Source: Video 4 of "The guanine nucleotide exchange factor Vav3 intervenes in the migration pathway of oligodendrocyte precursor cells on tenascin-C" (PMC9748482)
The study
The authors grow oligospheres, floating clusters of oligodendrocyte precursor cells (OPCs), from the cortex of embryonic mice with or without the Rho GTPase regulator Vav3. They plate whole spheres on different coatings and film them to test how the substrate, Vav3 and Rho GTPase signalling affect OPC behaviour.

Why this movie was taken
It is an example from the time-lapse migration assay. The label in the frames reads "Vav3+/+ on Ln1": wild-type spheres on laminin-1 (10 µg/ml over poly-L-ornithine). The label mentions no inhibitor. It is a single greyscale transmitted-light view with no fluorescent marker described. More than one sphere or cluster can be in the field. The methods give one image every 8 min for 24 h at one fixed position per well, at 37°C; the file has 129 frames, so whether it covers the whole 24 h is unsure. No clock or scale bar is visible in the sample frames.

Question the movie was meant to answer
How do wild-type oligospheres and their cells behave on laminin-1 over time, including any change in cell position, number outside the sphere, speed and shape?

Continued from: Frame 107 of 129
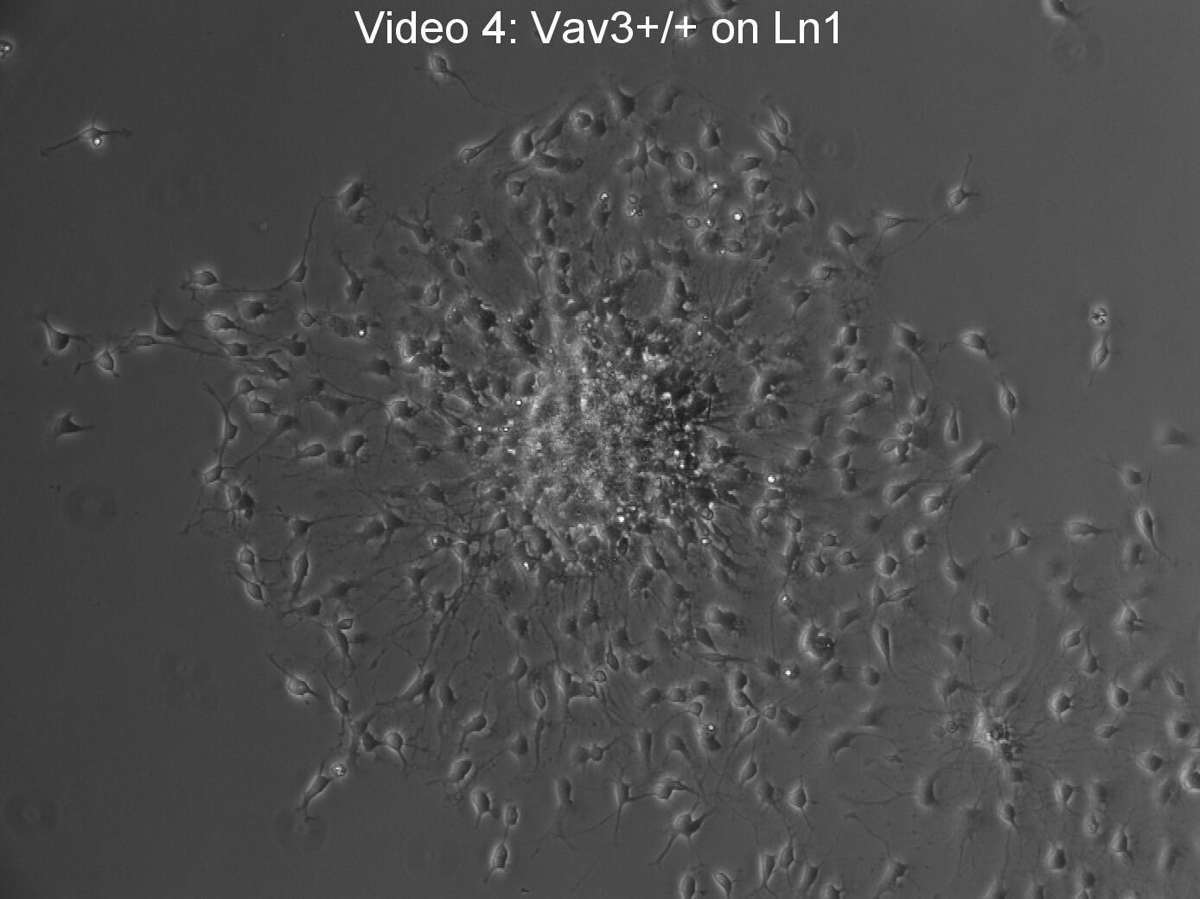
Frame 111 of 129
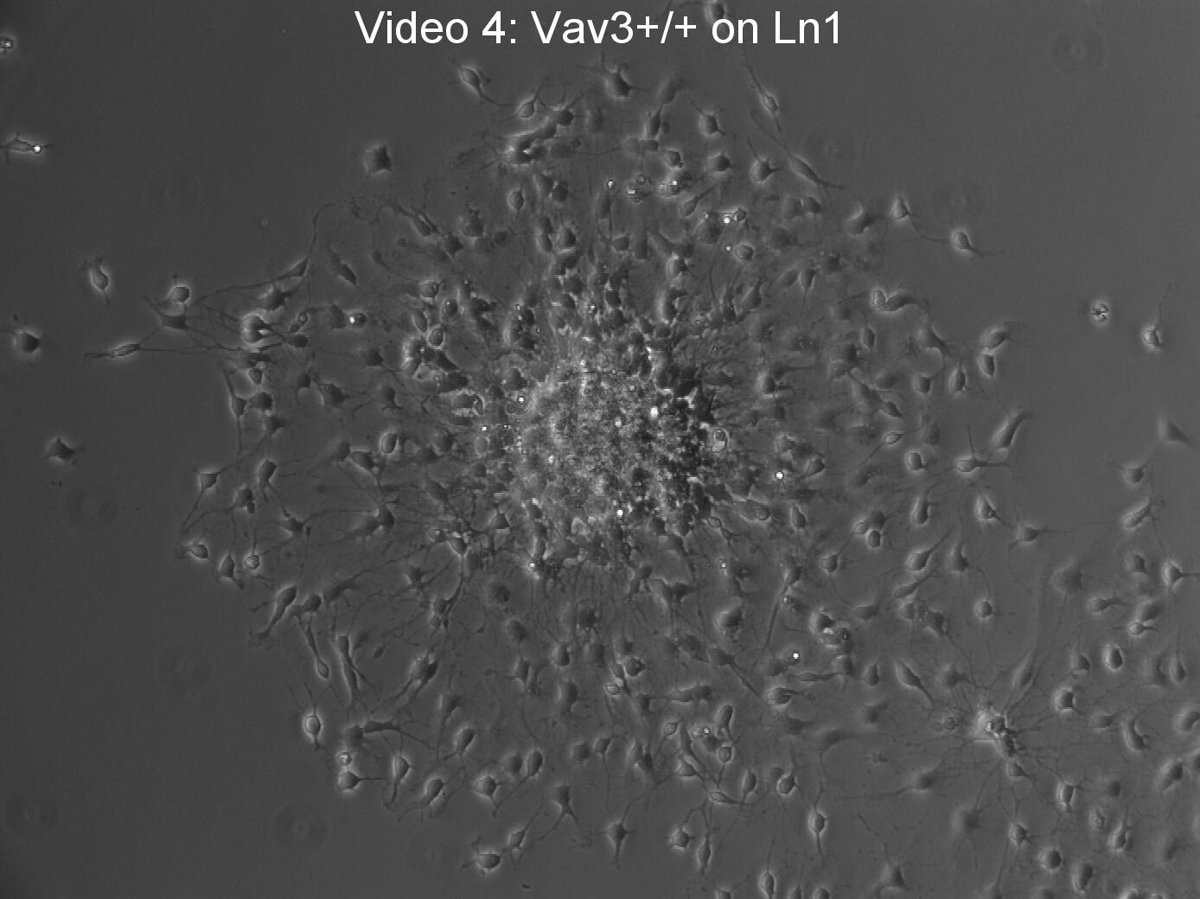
The OPCs keep making short, individually steered runs, so the halo's edge shifts locally but does not widen as a whole over about 32 min. The isolated left cell, stalled with opposed processes, broke that stalemate: it stayed almost still at first, then ran outward by about three soma lengths to the field edge. This fits one front winning while the other releases its grip on laminin. The outermost far-left cell gained about one soma length, mostly in one quick shift, and then paused, whereas the lower-left tip cell pulled back.

At the upper left, a rim cell crept outward and ended compact, without the long trailing process that had tied it to neighbours. At the upper right, slender cells now form a process-linked line, perhaps as brief as earlier ones. The cell that had approached the granular, immobile cell moved off, so their contact was not lasting.

A rounded, bright-rimmed cell appeared at the core's right margin and stayed there; mitosis, poor attachment or death could explain it, and no cleavage is visible. The thick core persists.

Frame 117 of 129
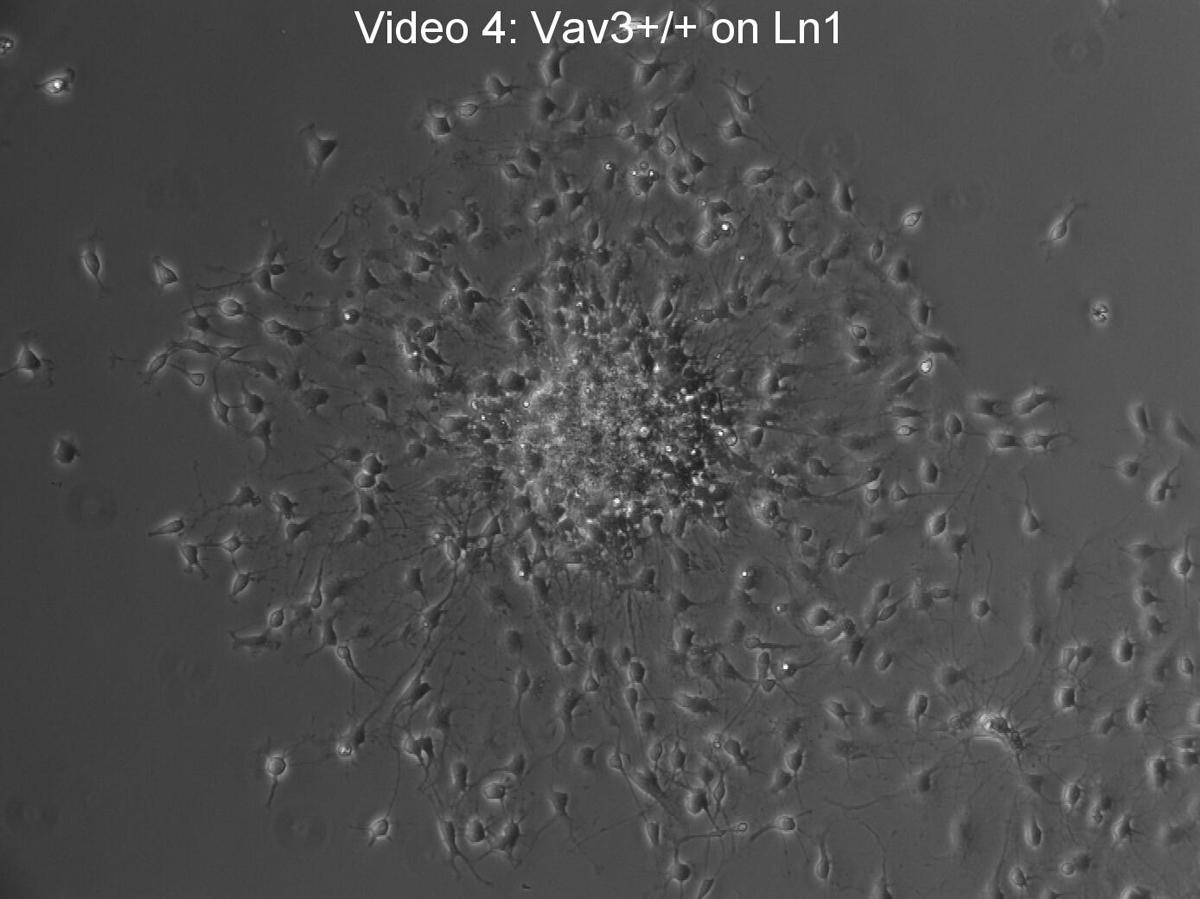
The OPCs push out at several separate points while retreating at others, so about 48 min of crawling again adds only local gains. On the right rim a cell left its neighbours and advanced about four soma lengths, and at the upper left the compact rim cell at first barely moved, then ran outward by two to three. Two lower-left cells also reached bare laminin, reversing the earlier pull-back there.

The far-left leader instead fell back toward its followers and lost its long front. The isolated left cell partly crossed the field edge, then returned with several processes, so the front that won at frame 111 held only briefly. The slender line at the upper right has broken up, while four cells now lie side by side beyond the right rim.

The rounded cell at the core's right margin brightened and looked two-lobed, then shrank in place to smaller bodies with bright particles. No pair of spreading daughters came from it, so death or poor attachment fits better than division. The thick core persists.

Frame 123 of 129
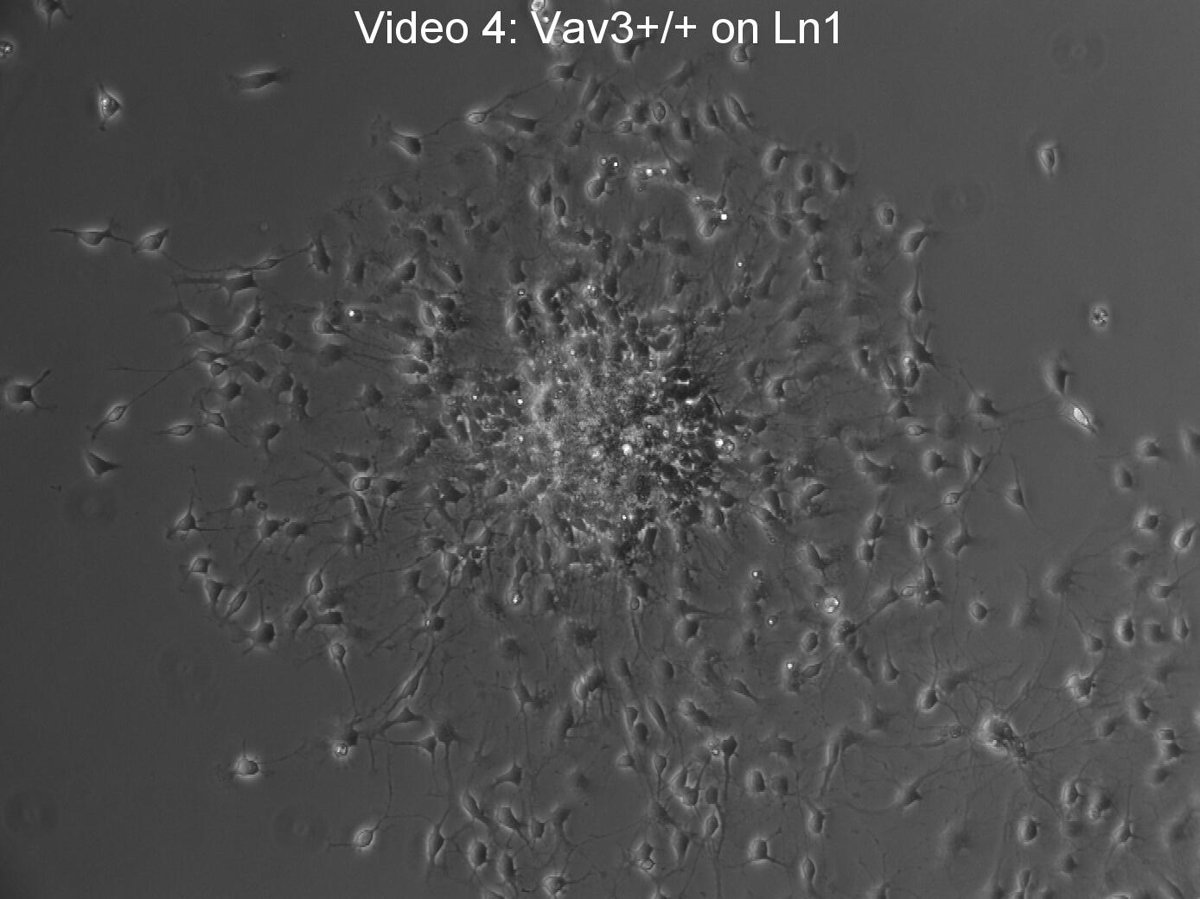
The OPCs keep migrating by switching between runs, pauses and turns, so over about 48 min they exchange positions more than they widen the halo. The upper-left rim cell kept running outward for another three to four soma lengths, then elongated across its path. The isolated left cell beyond it, marked by its bright particle, instead moved inward. The four cells side by side beyond the right rim dispersed, and two slender ones now lie farther out.

On the far left, two compact outer cells stretched into a process-linked line with little net advance. Just behind them an OPC divided. It lost its last process, became a bright sphere for about 16 min, cleaved at frame 121 into two lobes, and by frame 123 these lie flat and side by side. No neighbour reached it, so both cells are its daughters, and OPCs still proliferate this late.

Below and to the right of the sphere another cell rounded and became bright and lumpy, and stays so without parting into two. Blebbing before death is likely. At the core's right margin, the small round body stayed put. The thick core persists.

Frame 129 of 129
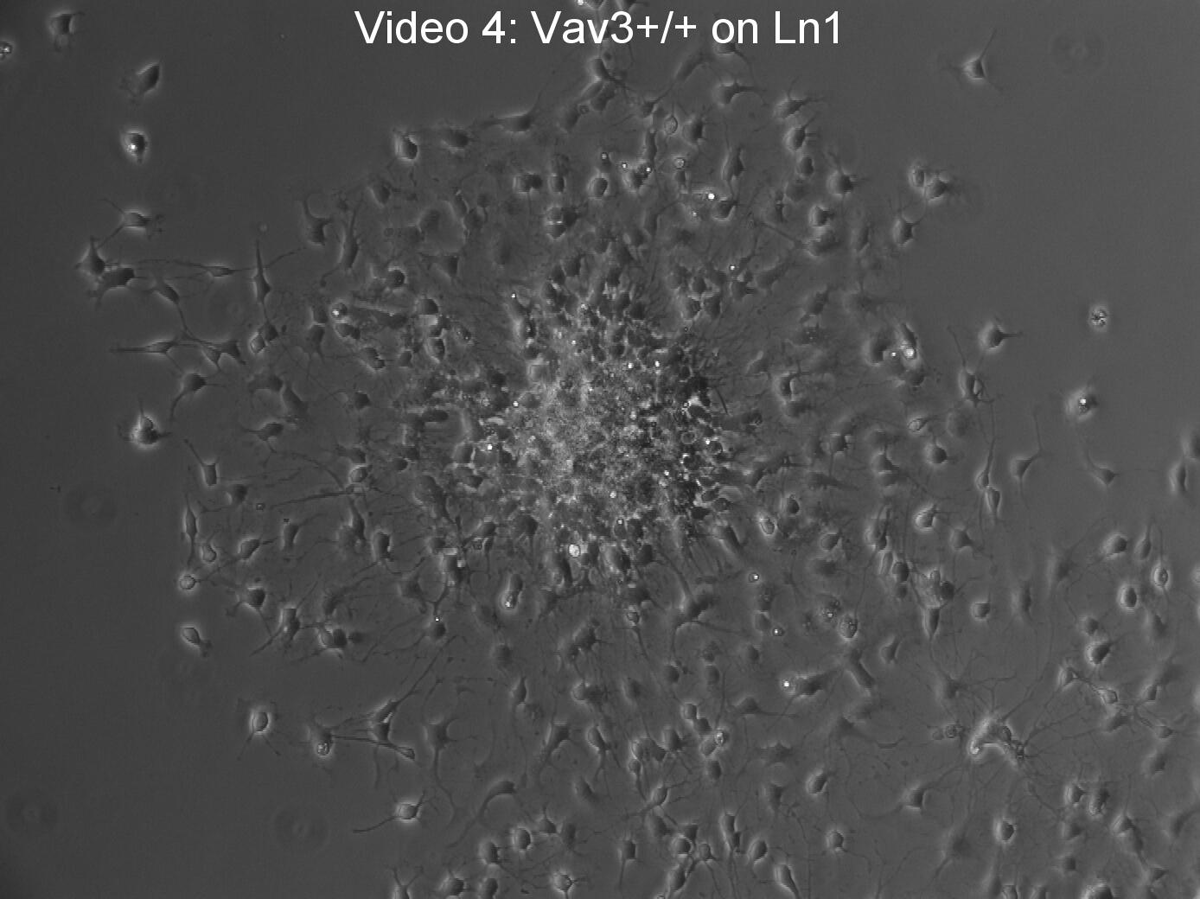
The OPCs end the movie as motile as before, still steering individually, so about 48 min of crawling reshapes the halo's edge rather than clearly widening it. The upper-left rim cell ran outward another four to five soma lengths and drew near the particle-bearing isolated cell, which crept inward by about two. Another lone left cell ran out of the field, while two cells nearer the halo met and moved inward together. A lone upper-right cell moved a similar distance to the rim cell, mostly along the edge. One of the two slender right cells turned back toward the halo, while its partner rounded and stayed very bright, perhaps dying.

On the right rim, a flat cell brightened into a spiky shape within about 16 min, its process broke into beads, and a bright body with particles remained. The lumpy cell below and to the right of the sphere collapsed within one frame to a small particle with fragments. Neither left daughters, so both probably died. The two daughters on the far left instead spread and separated.

The core stays thick, so unloading is incomplete. Overall, early radial release gave way to irregular, weakly directed migration. That Vav3 or laminin causes this is untested here, since no comparison condition is shown.

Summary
Oligospheres store OPCs in a ball. On laminin, the outer cells grip the surface, extend leading processes and crawl away; from other work, integrins such as α6β1 (PMC9488109) and Rho GTPases drive this, but neither is visible here. Assuming 8-min intervals, the film covers about 17 h. All three clusters were already attached and fringed with processes at the start. By about 2 h (frame 16), OPCs were leaving radially as separate cells. By 4–7 h (frames 32–56), the adjoining cluster had largely dispersed, the separate one was a small remnant, and their populations were mingling with the large sphere's. Thereafter cells ran, stalled, retracted and repolarised individually, and lines of cells were transient. Local gains added up: the area occupied by all cells grew from about 10% of the field at the start to 23% at frame 16, 39% at frame 56 and 61% at frame 129, more slowly toward the end. Release supplied most cells, but at least two OPCs divided (frames 46–52 and 119–124) and several others probably died. The large core broadened and frayed but was still thick at the end.

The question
The movie answers partly. OPCs move from tight fringes to wide, merging halos. A rough automatic count of somata outside the cores rises from about 35 to 180 at frame 56 and about 290 by frame 97, then levels off; it misses some cells, counts others twice, and loses those that cross the field edge. Shape is clear: cells alternate between compact, bipolar and multi-process forms. Speed is only relative. Automatically linked cells around the large sphere travel a path of roughly two soma lengths per 48 min, about one of it net, early and late alike, so I see no slowing. What falls is direction: among clearly moving cells the share heading inward rises from about 16% to 36%, though the average stays outward. No other condition is shown here. In companion films from the paper, one each, wild-type spheres on poly-D-lysine, tenascin-C and tenascin-R keep round, sharp outlines to the end, while one on laminin-2 spreads much as here. That suggests laminins promote unloading, but none of these films tests Vav3.

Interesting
1. Early movement is radial, while later cells turn and even head inward, at unchanged speed. Crowding may supply direction that fades as cells space out; in adult brain, OPCs space themselves by self-repulsion (PMC8128074). I am fairly sure of the change, but not of its cause. Tracking persistence against local density, including in sparsely plated single OPCs, would test it.

2. The separate cluster keeps a small core with long, thin radial processes to the end (frames 83–129), although most neighbours left. These may be less motile, strongly cohesive or differentiating cells. I am sure the core persists, but not of its identity. Staining for PDGFRα, O4, GFAP and nestin, or blocking cadherins, would help.

3. Rounding has several outcomes here. Two cells became spheres and cleaved into spreading daughters; some only retracted and crawled on; others shrank to bright particles without daughters, and living neighbours lay against such remains. I am confident of the two divisions, less so of death or of any clearing by neighbours. A nuclear reporter with a live caspase dye would separate release, division and death.

